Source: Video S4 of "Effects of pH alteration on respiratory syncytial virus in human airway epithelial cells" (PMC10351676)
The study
The authors treat primary human airway epithelial cells, grown submerged or at air–liquid interface, with Optate, an inhaled alkaline glycine buffer (target pH 9.8), or PBS, and test what this does to infection with GFP-labelled virus.

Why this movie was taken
It is one of eight videos of ciliary motion: one before Optate, then 30 min, 1, 2, 3, 4, 6 and 8 h with Optate. This is the 2 h video. The sample is presumably an air–liquid interface culture; donor, dose and whether it was infected are not stated for the videos. There is one greyscale panel, apparently transmitted light, with no fluorescent marker evident. It seems to be filmed off a monitor (a toolbar shows at the bottom of the last frame), so whole-picture shifts and orange patches may come from the recording. The dark diagonal band at lower left is not identified. Frame interval, playback speed and scale are not given; no clock is printed.

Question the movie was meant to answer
What is ciliary motion like in the culture at 2 h with Optate?

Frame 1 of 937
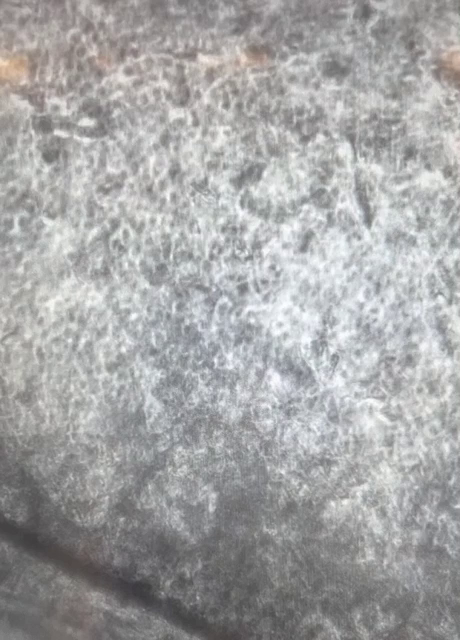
The airway cells form a packed sheet, and in transmitted light their borders appear as a fine cobblestone of bright rims around darker centres across much of the field. If this is an air–liquid interface culture, as seems likely, it should contain basal progenitors beneath mucus-secreting and multiciliated cells. In such epithelia each multiciliated cell carries a couple of hundred motile cilia, whose dynein arms burn ATP to slide microtubule doublets and bend the shaft. Neighbouring cilia beat in a watery layer and push the overlying mucus, with trapped virus, along the surface.

The experiment asks whether this machinery tolerates two hours of Optate. Glycine near its target pH of 9.8 should make the surface liquid alkaline, although the cells' own acid and bicarbonate transport may pull it back. In other studies moderate intracellular alkalinisation speeds ciliary beating, whereas extreme pH can injure cells.

At this moment the sheet looks largely continuous, with no wide bare area or mass of rounded, detached cells, so gross alkaline damage is not evident. The darker patches and the slender cleft-like feature could be folds, mucus or uneven cell height. Individual cilia are not resolved, and a single frame cannot show whether they beat; that needs local flicker in later frames.

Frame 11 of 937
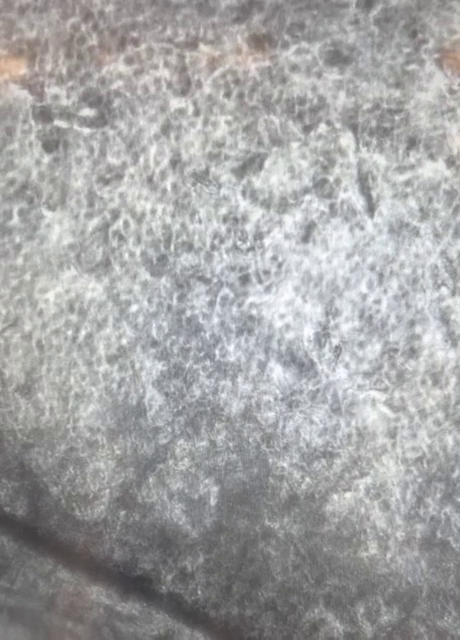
The epithelium holds its arrangement over these few frames, and no ciliary beating or mucus transport can be made out. The cells, the cleft and the dark patches beside it all shift together by about the same amount, dark band included, so this is recording or stage movement rather than cell migration or contraction. Cells keep their neighbours and the cleft does not widen, as expected if tight junctions and desmosomes still hold the sheet together, although so short a stretch could not reveal slow loosening.

The missing beat signal is not evidence that Optate has stopped the cilia. Human airway cilia typically beat around 10 times a second and are only about 0.2 to 0.3 µm thick, so here they would probably show only as a faint shimmer over individual cells. Fine brightness changes are no larger than the recording's own flicker, and no debris visibly travels across the cells to report surface flow.

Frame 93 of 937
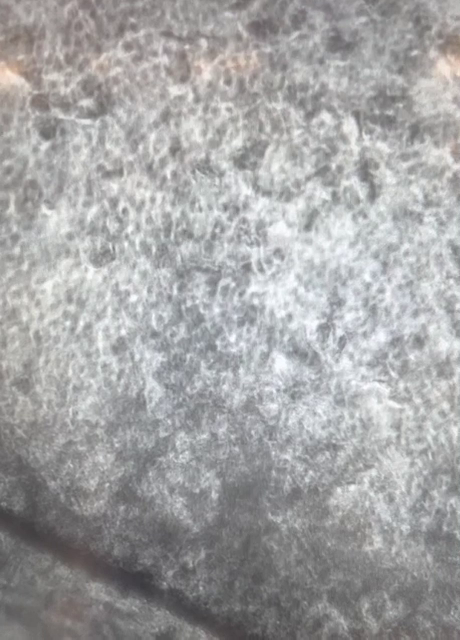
Cilia are probably beating in one small group of cells near the middle of the sheet, beside the small looped structure. This patch, two to three cells across, flickers several times more strongly than the tissue around it from one moment to the next. Human airway cilia beat fast enough to give such a rapid local shimmer, whereas focus drift or mucus redistribution would change brightness slowly. Most of the surrounding cobblestone shows nothing comparable, so active cells are either sparse or mostly hidden by poor contrast.

The upper surface also changes slowly. The slender cleft loses its sharp lower tip and fades, a small pale patch brightens near the centre, and a rounded outline to its left becomes clearer. The crescent-shaped hollow near the cleft creeps by roughly a cell width toward the central pale patch while the cells beneath keep their neighbours. That suggests a thin layer of mucus or liquid starting to slide over a stationary epithelium, although refocusing could still explain the fading cleft. No cell shedding is visible, and the cells do not close in around the cleft, which favours a fold or overlying mucus over a true tear.

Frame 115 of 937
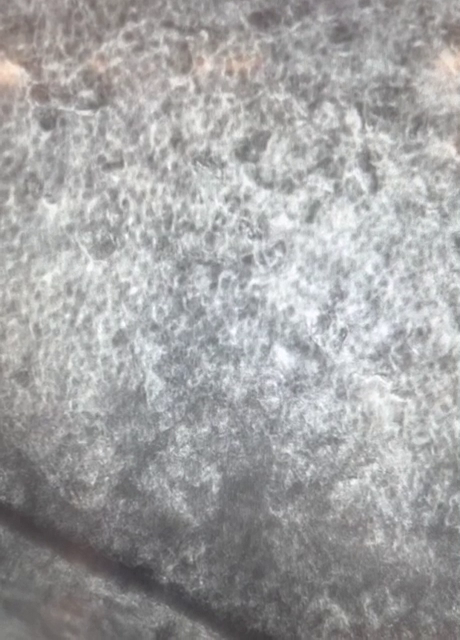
The beating patch near the centre keeps flickering while the rest of the epithelium stays quiet, as expected if a few multiciliated cells are active at two hours of Optate. The shimmer returns at the same cells although the whole picture shifts, so it belongs to the tissue and not to the recording. Single cilia are not resolved, and their stroke cannot be described.

The cells keep their neighbours, and the cobblestone moves with the dark band. Over it, faint surface texture slides by about a quarter of a cell width, broadly toward the central pale patch. Such a drift fits mucus or surface liquid moving across cells that are held by their junctions. The pale patches near the centre stay beside the same cells, so not everything at the surface is carried; they may be features of the epithelium itself or mucus tethered to it. A few rims look crisper, which probably reflects focus.

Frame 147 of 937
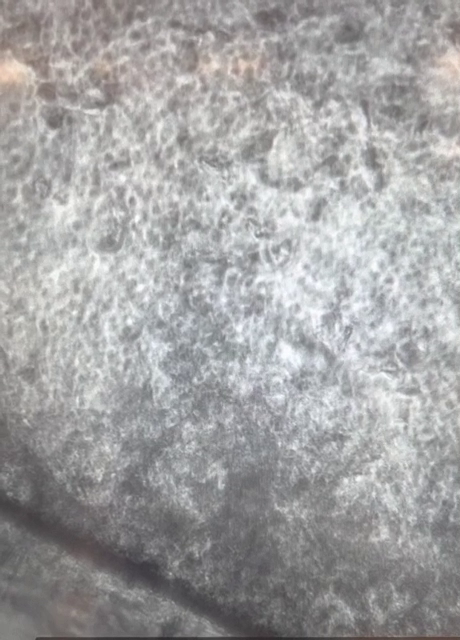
The surface layer keeps creeping over a stationary epithelium, and the central patch of cells keeps shimmering, so ciliary beating and slow surface movement now appear together. The fine texture advances by about a third of a cell width toward the central pale patch, while the cells beneath keep their neighbours and share only the overall recording shift. Cilia could be dragging this layer, but passive flow in the surface liquid would look similar.

Within the layer, a rounded dark profile left of centre gains a sharper, cup-like edge, the small looped structure nearer the centre becomes more V-shaped, and a furrow beside the central pale patch darkens. These could be mucus folds or shed cell material turning as they are pulled, with some help from focus. The profile itself hardly advances, so parts of the layer may be caught on the surface. The intact cobblestone argues against gross detachment at two hours of Optate.

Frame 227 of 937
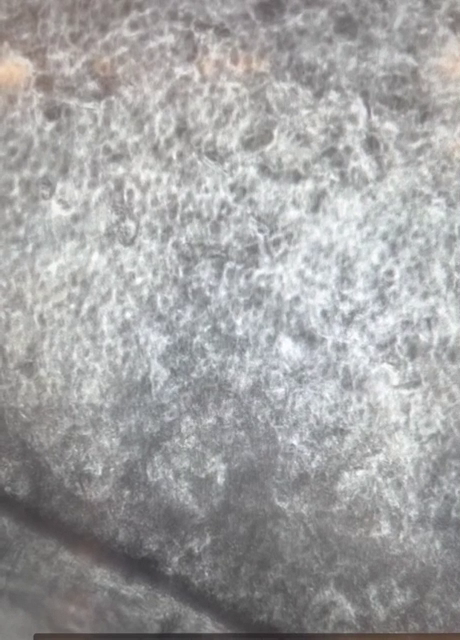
Loose material is now carried over the epithelium, probably as part of a sliding mucus or liquid layer. The cup-like profile left of centre becomes a narrower, grainy, ring-like body and moves about one and a half cell widths toward the middle of the sheet. Farther back along an oblique path, a small rounded body and the pale patch just ahead of it creep by most of a cell width toward the central pale patch. The cells beneath them stay in place. Their shared direction fits transport better than refocusing, which would change outlines without moving several of them the same way.

The central patch of cells continues its rapid shimmer, so beating cilia are available to push this layer, although passive flow is not excluded. The furrow beside the central pale patch fades early, the V-shaped structure loses definition later, and a pale crescent appears toward the edge of the view, as folds passing through focus might. The cobblestone remains unbroken.

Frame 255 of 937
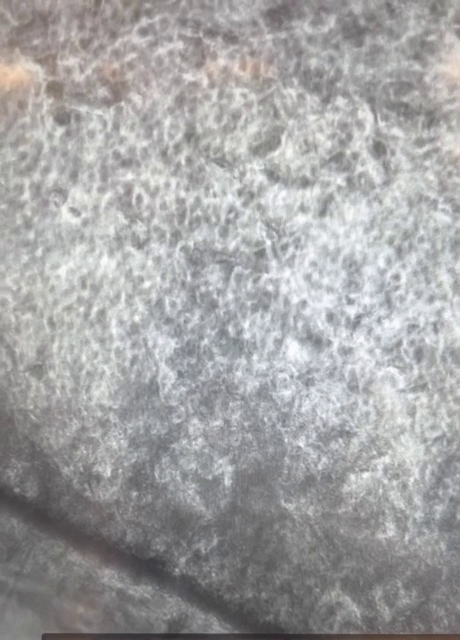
The grainy body left of centre is probably mucus or shed cell material lying above the epithelium. Its dark rim thins and its outline is nearly gone by the end, while it slips about a third of a cell width past the bright-rimmed cell beside it, which keeps its place. The small rounded body farther back creeps on by about half a cell width, with the dark spot in its pale neighbour just ahead. These movements continue the earlier direction, so the surface layer is still sliding. The fading itself may come from tilting, flattening or a slight change of focus.

The patch of beating cells near the centre keeps its rapid shimmer, in keeping with cilia working at two hours of Optate. Whether they drive the sliding layer is not shown, since passive flow would carry loose material too. The V-shaped structure remains recognisable, the pale crescent softens, and the cobblestone moves only with the recording and shows no gap.

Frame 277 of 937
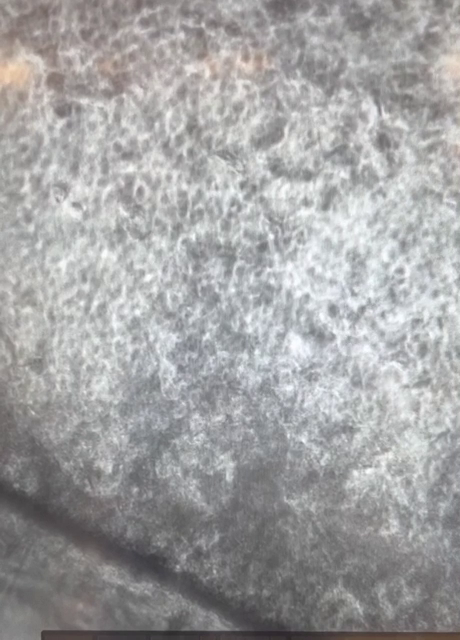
Ciliary beating continues in the central patch, which flickers well above the surrounding tissue, while the epithelial sheet stays in place. The interval is too short for the surface layer to move far. The small rounded body toward the edge of the sheet creeps by only a fraction of a cell width, consistent with the slow sliding seen before but not adding to it.

The faint structures in that layer lose some detail. The dark, streak-like furrow left of the V-shaped structure gives up its fine central line, and the V itself softens. The small slit above them looks grainier, and the grainy body left of centre shows a faint dark outline again, so its earlier fading probably did not mean that it had dissolved. Mucus strands tilting as they are pulled would look like this, and a small refocus would too. The cells keep their arrangement, with no sign of rounding or loss at two hours of Optate.

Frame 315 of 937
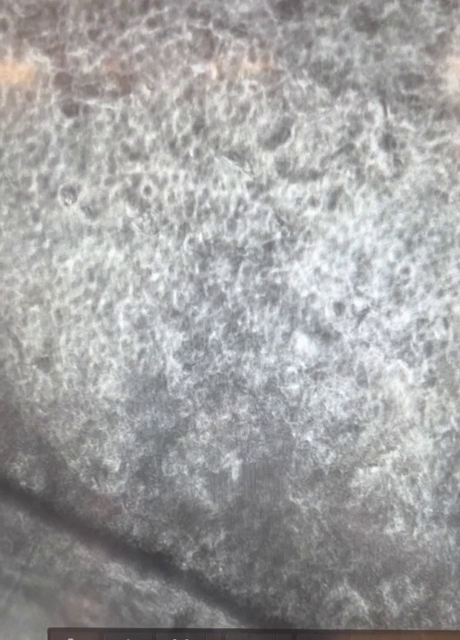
Two loose bodies move together over the epithelium, which strengthens the case for a sliding surface layer. The small ring toward the edge of the sheet turns granular and advances about half a cell width, and the dark spot in the pale patch just ahead of it goes nearly a cell width the same way, while that patch dims. Neighbouring cells do not follow, so these are probably shed cells or mucus clumps above the sheet. The central patch of cells keeps shimmering strongly, so cilia remain active close to the path they are heading for.

The grainy body left of centre regains a beaded texture by the middle of the interval. The dark centre of the bright-rimmed cell beside it shrinks from an oval to a small round spot; its neighbours are not drawn inward, so apical constriction is unlikely and a focus change or passing mucus is more so. The slit above the V-shaped structure becomes crisper as nearby cell rims soften. Ciliary drive and passive flow would both produce this drift.

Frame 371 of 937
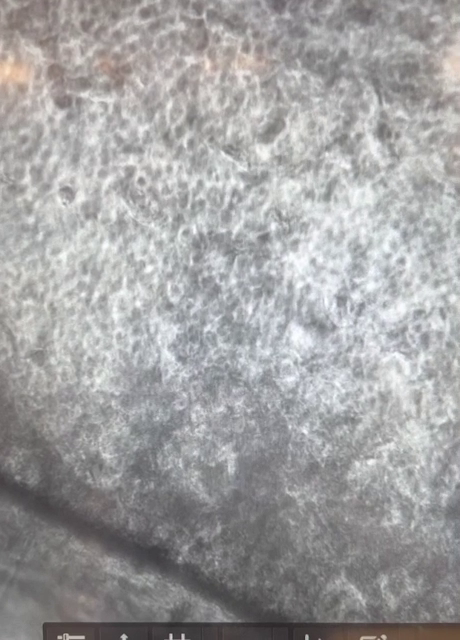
The surface layer keeps sliding over a stationary epithelium, and the central patch of cells keeps beating. The round, bright-rimmed body toward the edge of the sheet advances about two-thirds of a cell width, still toward the central pale patch. Its companion just ahead moves a similar distance and then smudges, perhaps because it sinks or tilts out of focus.

The grainy body left of centre grows from a small beaded cluster into a broader, dark-edged oval reaching alongside the bright-rimmed cell, mostly in the second half. That cell stays among its neighbours, so the oval is more likely mucus or shed material unfolding or gathering than a swelling cell. Beyond it, the curved dark hollow above the V-shaped structure fades, a rounded dark spot near the central pale patch smudges, and the V becomes more branched and grainy as its upper part slowly shifts. A hollow that disappears without neighbouring cells closing in was probably surface relief, not a gap being repaired. Cilia or passive flow could move this layer. The cobblestone shows no wide breach after two hours of Optate.

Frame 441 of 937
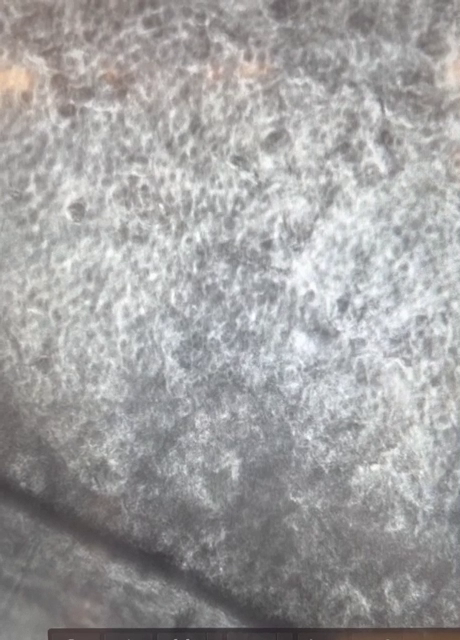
The round body continues its journey over the epithelium, gaining just over one cell width on the cells beneath it and still heading toward the central pale patch. Its small dark centre fills out into a larger round profile, as a shed cell or mucus clump might if it rolled or changed height. Part of its advance looks like a sudden jump in the second half. The recorded picture hangs shortly before, and the beating patch freezes at the same moment, so the jump is missed time and not a burst of flow.

Outside that pause, the central patch shimmers as before, so its cilia are still beating. Several surface structures change along with the body. The grainy oval near it loses its outline, the slit's bright edge gives way to a dark oval, and the V-shaped structure gains dark spikes along an oblique furrow. A sliding, flexible mucus layer would rearrange in this way, with refocusing adding to it. No wide gap opens in the cobblestone.

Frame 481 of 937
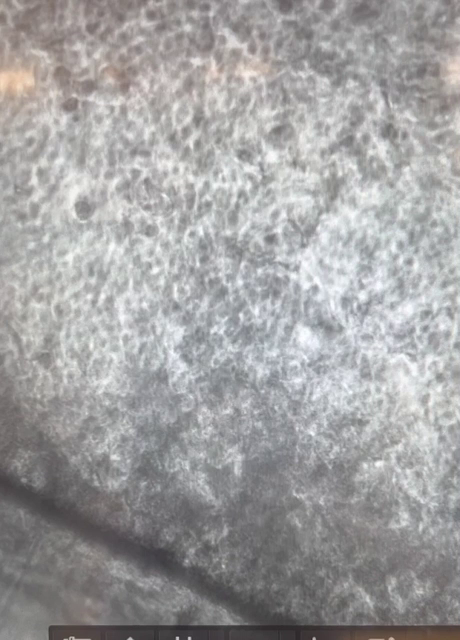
The round body moves on in the same direction by about half a cell width, so transport over the epithelium is continuing. Cells around it keep their places. Its centre becomes a smoother, rounder dark disc, as a shed cell or compact mucus clump might look once it sits in focus. The patch of cells near the centre still flickers rapidly, so ciliary beating and surface sliding go on together, though the movie does not show that one causes the other.

Nearby, the oval lost earlier returns with loop-like internal folds, which fits mucus or shed material better than an intact cell. The V-shaped structure darkens into forked lines, and faint parallel lines appear above it, possibly wrinkles where a mucus film is being pulled. Several cell rims sharpen at the same time, so focus also changes a little. The cobblestone still shows no wide gap.

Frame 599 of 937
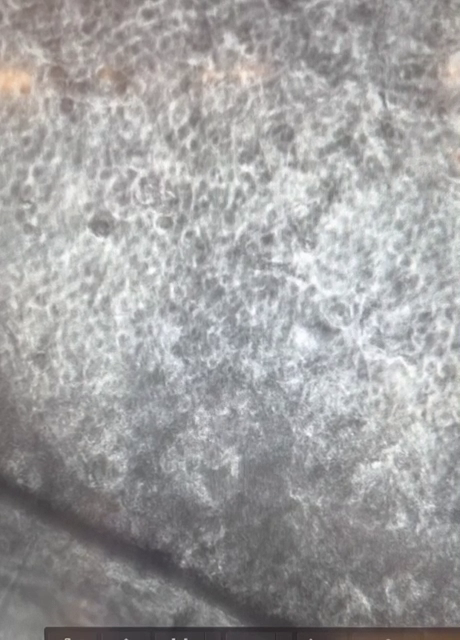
A loose body is carried more quickly over the airway epithelium. It advances about two cell widths toward the middle of the sheet, slowly at first and fastest toward the end, while the cells around it, the pale patch and the dark band barely move. It also loses its bright halo and turns dark and grainy, as a shed cell or mucus clump might if it rolled or sank toward the surface. The folded oval nearby shifts by no more than about half a cell width, so it may be held back by mucus.

Between that oval and the V-shaped structure, the beating patch shimmers steadily. It nearly alternates from one sampled picture to the next, as a fast cyclic stroke would. A weaker patch nearer the dark band flickers at a different rhythm, which argues for separate ciliated cells and against monitor flicker. The body drifts closer to the stronger patch, and cilia may be drawing it in, but passive flow is not excluded. Farther right, the V-shaped structure loses definition as a looped ring and bright strand emerge, possibly mucus folds.

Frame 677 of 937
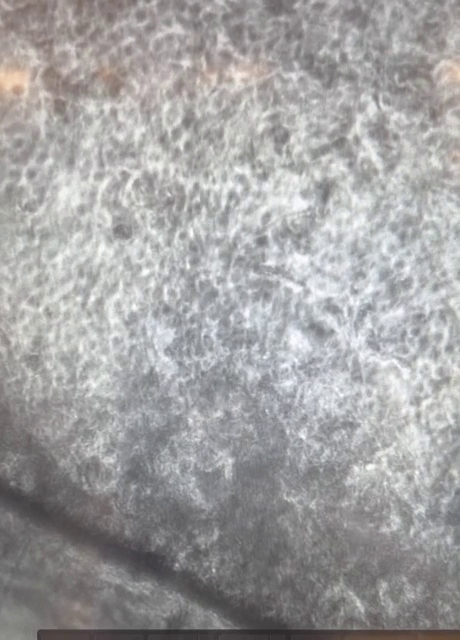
A loose body keeps travelling over the airway epithelium, and its path bends. It moves about two more cell widths, first obliquely and then almost sideways, passing just below the folded oval. It advances fastest in the first half, then slows and looks slightly smaller and fainter. Cells, the folded oval and the pale patch move only slightly or with the recording. A curved path fits local circulation in the surface layer; in human bronchial cultures, coordinated cilia drive circular mucus flows whose size rises with ciliated-cell density (PMC5799192). Passive flow around an anchored mucus fold could bend the path too.

The central patch of cells still beats rapidly, with weaker patches elsewhere, including beyond the central pale patch. Active cells thus seem to be scattered in small groups. Toward the right, a dark wedge deepens, a fine strand emerges below it and the streak-like furrow sharpens, as mucus folds coming into focus might. The cobblestone remains unbroken.

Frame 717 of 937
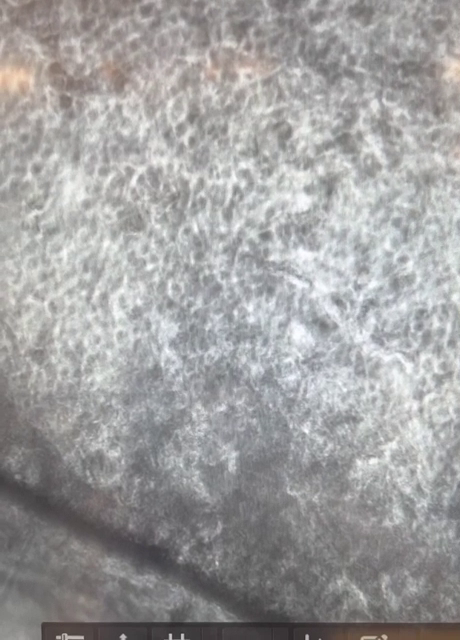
The loose body slows over the epithelium but does not stop. It creeps about two-thirds of a cell width and curves slightly back toward the folded oval. Its dark outline breaks up and its contrast drops, leaving a paler, grainy oval that can still be followed. A shed cell or mucus clump could have caught on mucus near the folded oval, or tilted partly out of focus. The nearby cilia have not stopped, because the central patch keeps its rapid shimmer. Snagging or a local change in flow is therefore a better reading than loss of beating.

The fine surface texture also keeps sliding over the cells. Farther right, the dark wedge pales gradually and the fine strand below it dissolves into grain, while the furrow's bright edge stays and seems to continue into a longer pale line. These fit mucus folds or surface creases. The cobblestone shifts only with the recording, with no breach.

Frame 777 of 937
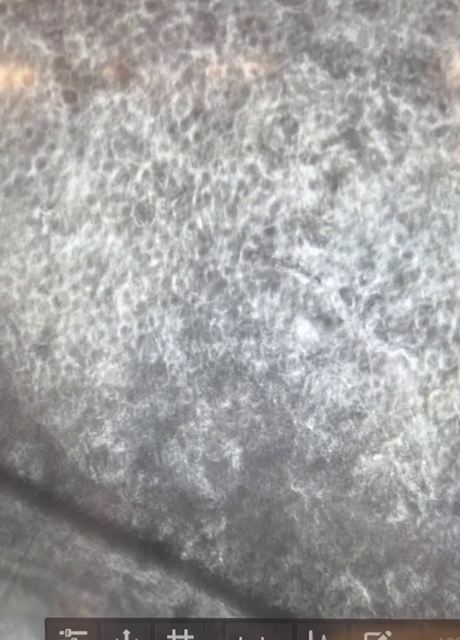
The loose body is still on the epithelium and becomes compact and dark again, so its earlier fading was not removal. It creeps about half a cell width along its curved path and ends as a crisp, dark-grained oval with a thin pale rim, as a shed cell or mucus clump might if it tilted or returned to focus. The folded oval that lay beside it has meanwhile broken into fainter strands. Cells beneath them keep their neighbours.

The central patch continues to shimmer, and the fine surface texture keeps sliding, so beating and slow transport persist while this body is nearly held up. Mucus tethered to the surface could restrain it. Toward the right, the upper of the pale patches dims and merges with its surroundings, a dark smudge beside it becomes more distinct, and a small hollow along the oblique pale line gains a rounder edge. Thin mucus spreading or a slow focus change could explain these. The cobblestone shows no breach.

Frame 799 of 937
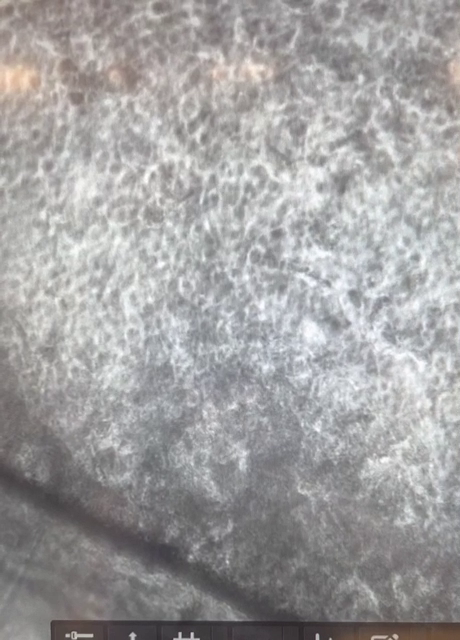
The epithelium barely changes over this short interval, but its central patch of cells shimmers strongly, so the cilia there are still beating two hours into Optate. The surrounding cells keep their neighbours and shift with the dark band. The fine surface texture slides by a small fraction of a cell width, in the direction seen before.

The dark, grain-filled body creeps about a quarter of a cell width and stays distinct, only slightly paler. Behind it on the same path, a large pale-rimmed outline becomes visible, perhaps another piece of mucus or a shed cell arriving. Toward the right, the bright edge of the furrow becomes slightly more broken, and a thin dark streak in the upper part of the sheet grows a little clearer, as mucus creases at different heights might. The sheet has no visible breach.

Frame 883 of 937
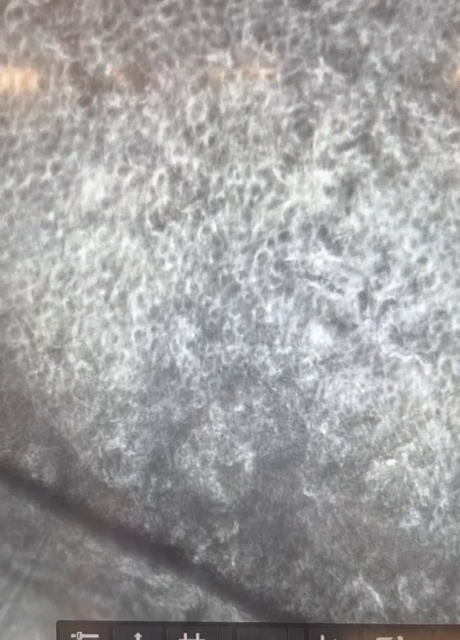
A second dark body now follows the first along the same lane over the epithelium, so the surface transport repeats. It condenses within the pale-rimmed outline behind the first body, then moves about two cell widths in the second half of the interval and comes up against it. A third, fainter dark body appears farther back on the lane toward the end. The first creeps about half a cell width, turning beaded and ragged. Cells beneath keep their places. Repeated passage along one lane fits a steady local stream of mucus or surface liquid better than focus drift, and the lane leads toward the patch of cells that still shimmers. Cilia there may help draw material in, although passive flow could follow the same channel.

Elsewhere, a slim dark streak in the upper part of the sheet fades early, while the nearby dark wedge stays. Fine parallel lines appear just beyond the furrow around the middle of the interval, and a pointed bright strand forms along its upper side. Wrinkles in a mucus film under slight tension would look like this. No breach opens.

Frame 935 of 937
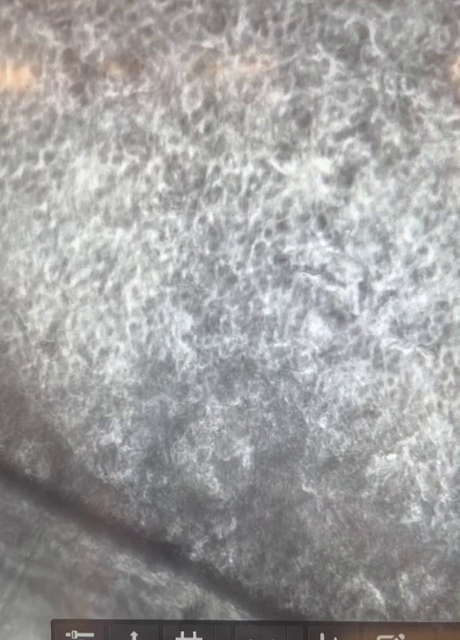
The epithelium ends the movie as a continuous sheet with a patch of cilia still beating and loose material still moving over it. The third dark body advances more than one cell width along the same lane, then fades. The two bodies ahead of it break up into grainy fragments by the middle of the interval, perhaps as they spread or tilt out of focus. Farther right, the pointed strand above the furrow softens, and the furrow's beaded floor merges into a smoother dark line as a bright edge strengthens beside the dark slit at its far end, as mucus creases might.

Across the whole movie, the cobblestone shows no wide breach, so gross detachment at two hours of Optate is not evident. Ciliary beating is preserved in at least a few small groups of cells, one strong and several weak, and a surface layer slides slowly past most of the quiet-looking sheet. Whether Optate sped or slowed the beat cannot be judged without a known frame rate and the same field before treatment.

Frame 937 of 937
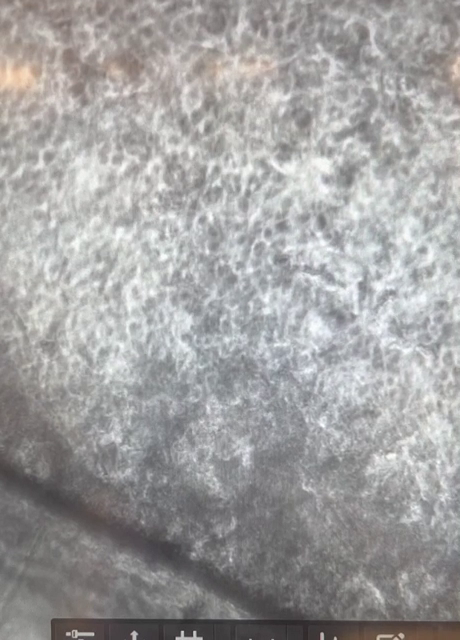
The epithelium does not visibly change in these last two frames. Its cells keep their neighbours, and the furrow, the dark slit at its far end and the pale patches keep their form beside the same cells. The slight differences in crispness along the furrow are no larger than the recording's flicker.

Such stillness says little about the cilia. A step this short cannot show a repeating stroke, and single cilia are not resolved, so the evidence for beating rests on the sustained shimmer of the central patch in earlier frames. The slow sliding of the surface layer would not be expected to show either. The sheet therefore ends without a visible breach at two hours of Optate, and nothing here suggests that its active cilia have stopped.

